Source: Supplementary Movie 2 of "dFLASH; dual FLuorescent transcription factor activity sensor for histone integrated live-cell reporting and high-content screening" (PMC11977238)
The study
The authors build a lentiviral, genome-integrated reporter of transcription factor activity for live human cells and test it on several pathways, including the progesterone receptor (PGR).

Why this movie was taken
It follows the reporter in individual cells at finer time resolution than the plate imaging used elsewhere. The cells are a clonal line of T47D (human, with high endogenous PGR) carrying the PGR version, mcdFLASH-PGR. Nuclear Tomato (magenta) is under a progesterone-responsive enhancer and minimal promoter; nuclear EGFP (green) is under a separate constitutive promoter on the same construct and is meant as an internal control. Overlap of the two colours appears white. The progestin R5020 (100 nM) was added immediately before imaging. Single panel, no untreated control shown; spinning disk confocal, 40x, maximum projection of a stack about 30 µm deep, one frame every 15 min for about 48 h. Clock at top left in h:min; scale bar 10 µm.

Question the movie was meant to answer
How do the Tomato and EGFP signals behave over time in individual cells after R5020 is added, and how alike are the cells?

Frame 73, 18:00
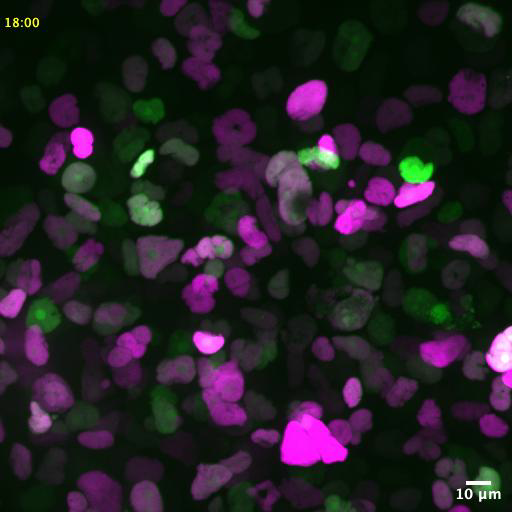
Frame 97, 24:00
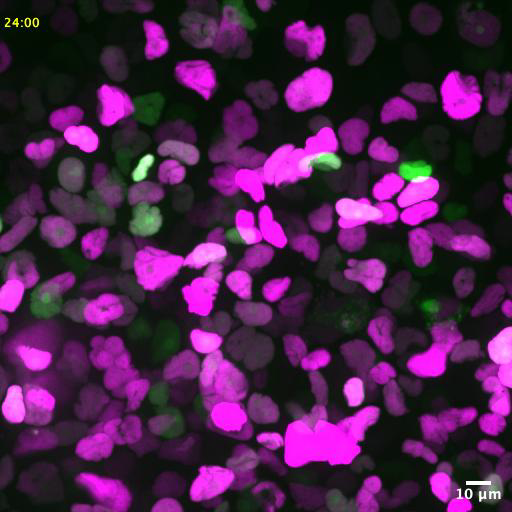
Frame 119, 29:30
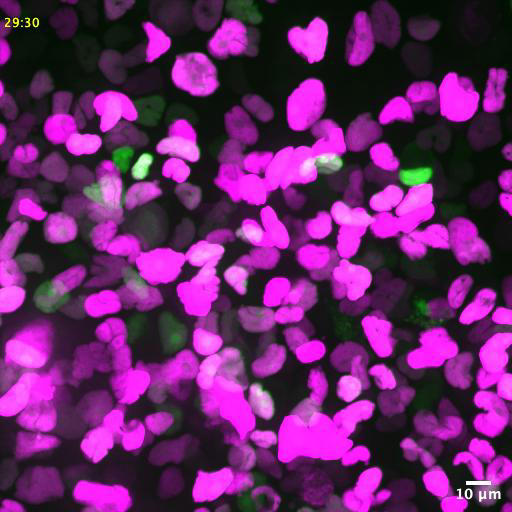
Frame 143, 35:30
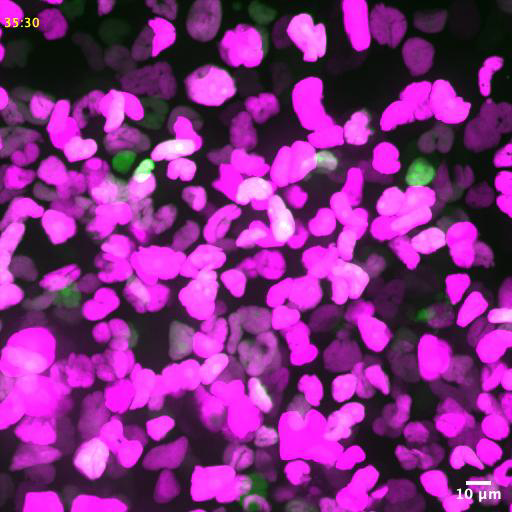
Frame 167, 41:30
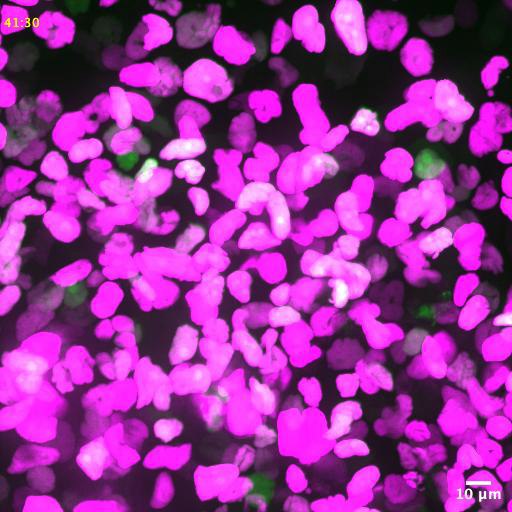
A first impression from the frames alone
The 'constitutive' EGFP control is biphasic: it falls for most of day one and rises on day two, often after the same nucleus has saturated in Tomato. Seen: EGFP declines in cells with and without Tomato, bottoms at about 18-24 h, then climbs. Tomato-saturated nuclei turn pale or white, while the broad Tomato-saturated pair stays low in EGFP for most of the movie, which argues against simple bleed-through. Known: bleaching alone cannot produce a rise, and in T47D progestins are reported to push cells through about one cycle and then slow proliferation. Inference: three causes could combine. Active PGR at the enhancer may reach the neighbouring promoter; hormone may raise general expression; or stable EGFP may build up once growth-arrested cells stop diluting it. The arrest explanation is not raised by the background and predicts that the turn coincides with the last division. Either way the Tomato/EGFP ratio is not a neutral normalisation.

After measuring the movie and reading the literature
Control colour dips, then rises after hormone
In these breast cancer cells the green signal meant to stay constant falls for most of the first day after a progesterone-like drug and climbs on the second; the paper's own supplementary plots already show the hormone-dependent rise with controls.

No vehicle-treated T47D movie exists, so the movie alone cannot show that the hormone causes either phase; the link comes from the paper's plate data.

The observation is real in this one field. Of 16 nuclei tracked from the first 12 h to beyond 28 h, 11 lose green signal and then regain it; 5 do not. Median nuclear green goes 60, 33, 60 at 0, 18-21 and 45 h, so it recovers to the start and does not exceed it. The turn usually precedes Tomato saturation (median Tomato 89 of 255), and some nuclei decline again.

Imaging artefacts are unlikely to explain the rise but are not all excluded. The longest Tomato-saturated pair stays dim in green, and the bleed-corrected rise in the 19 biphasic tracks is still 1.8-fold at the median, though one falls to 1.0. A texture test for bleed-through was weakly positive and does not help. Most low-Tomato windows on day two keep dimming while Tomato-positive ones rise, but they are few and some low-Tomato tracks rise. The HIF movie, another line at the same settings, lacks the pattern.

The paper already shows the rise. Supplementary Fig. 5k plots GFP alone in this clone: with 10 nM R5020 it is flat or slightly low, then climbs about 2.3-fold from roughly 16-20 h, while ethanol, oestradiol and DHT stay flat. The text reports the R5020-dependent EGFP change, its absence in BT474, and the caution about the internal control. Figs 2 and 3 show only ratios or Tomato for the time courses.

Of the three proposed causes, stable EGFP accumulating after arrest is the least likely: the EGFP is destabilised, with about 2 h turnover, and 11 nuclei pass through both phases on one continuous track. I did not align traces to division. Enhancer spill-over and a slower T47D-specific progestin effect both remain. Low-Tomato dimming favours spill-over; flat level correlations, weak timing correlation, the lag behind Tomato and the silent BT474 clone speak against it.

What is left is the day-one fall, larger than in plate data. It steepens at 5-12 h, which bleaching alone does not predict, yet bright nuclei fall faster at the start, which it does. Light load is likely to contribute; early hormone-driven repression is possible. A vehicle movie at 15-min intervals would decide. The finding is correct, mostly published, and of modest interest.

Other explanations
1. STABLE EGFP ACCUMULATING AFTER GROWTH ARREST: 0.05 as main cause. For: T47D burst-then-arrest on progestin (PMC4021501). Against: d2EGFP, turnover about 2 h per the authors; 11 nuclei pass through both phases on one continuous overlap track; median maximum rise 0.12 log2/h exceeds what loss of dilution could give, about 0.03 for a ~30 h doubling (assumed). The direct test, aligning to last division, was not run: mitoses were not scored and merging makes it unreliable.
2. TOMATO BLEED-THROUGH: 0.07 as main cause. For: green floor is higher under clipped Tomato (2nd percentile 33 v 16); texture correlation of green with Tomato is weakly positive (median 0.12, n=736); the weakest corrected rise is 1.0x; clipped Tomato cannot be fully corrected. Against: the earliest, longest-saturated pair stays green-dim; corrected median rise 1.82x; bright nucleolus-like spots in green (by eye).
3. GAIN OR FOCUS DRIFT: 0.04. Against: low-Tomato nuclei fall while others rise, but only 26 windows from 24 h on and not every track agrees; plate data with vehicle reproduce the rise.
4. BLEACHING, for the fall only: contributes, 0.5. For: in the first 5 h bright nuclei fall faster than dim ones (-0.081 v -0.036, then -0.060 v -0.030). Against it alone: fall steepens to -0.09 at 5-12 h; HEK293T with the same settings shows no matching fall (coarse); a 2 h protein should re-equilibrate within hours (inference).
5. ROUNDING OR CROWDING: minor; integrated signal also rises, although slope correlates with area change in some bins (up to 0.39, mostly under 0.25).

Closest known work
NEAREST, opened: PMC11977238, the source itself. Same clone, ligand and EGFP cassette; the R5020-specific late rise is plotted as a well mean (Supp. Fig. 5k, 10 nM) and stated in the text. Left as new: per-nucleus timing (11 of 16 biphasic, minima about 16-23 h) and a day-one fall larger than in the plate data, cause unknown.
Also opened: PMC4021501 (T47D burst then arrest on progestin; no reporter-control data). PMC7137763 (single-vector steroid-receptor dual reporter with an IRES Renilla control said not to be hormone regulated; same concern, different design).
Search results only, not opened: PMC4664949 (transcriptional interference in a dual-luciferase system), PMC7056976 (dual-fluorescent enhancer-promoter reporter), PMC10605489 (sister NanoFIRE system).

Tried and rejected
Texture correlation as a bleed-through test: weakly positive (median 0.12, n=736), so it does not exclude bleed-through. Per-cell coupling of green and Tomato slopes: rho 0.11 (ns), 0.31 (p=0.001), 0.18 (ns), -0.28 (ns) in successive 8 h bins from 16 h, so no general coupling is claimed. Turn versus Tomato timing: p=0.06, n=23. HIF tracking gave short tracks because cells move. Mitoses not scored. Searches for steroid induction of the CMV promoter or hormone-regulated internal controls found no closer case.

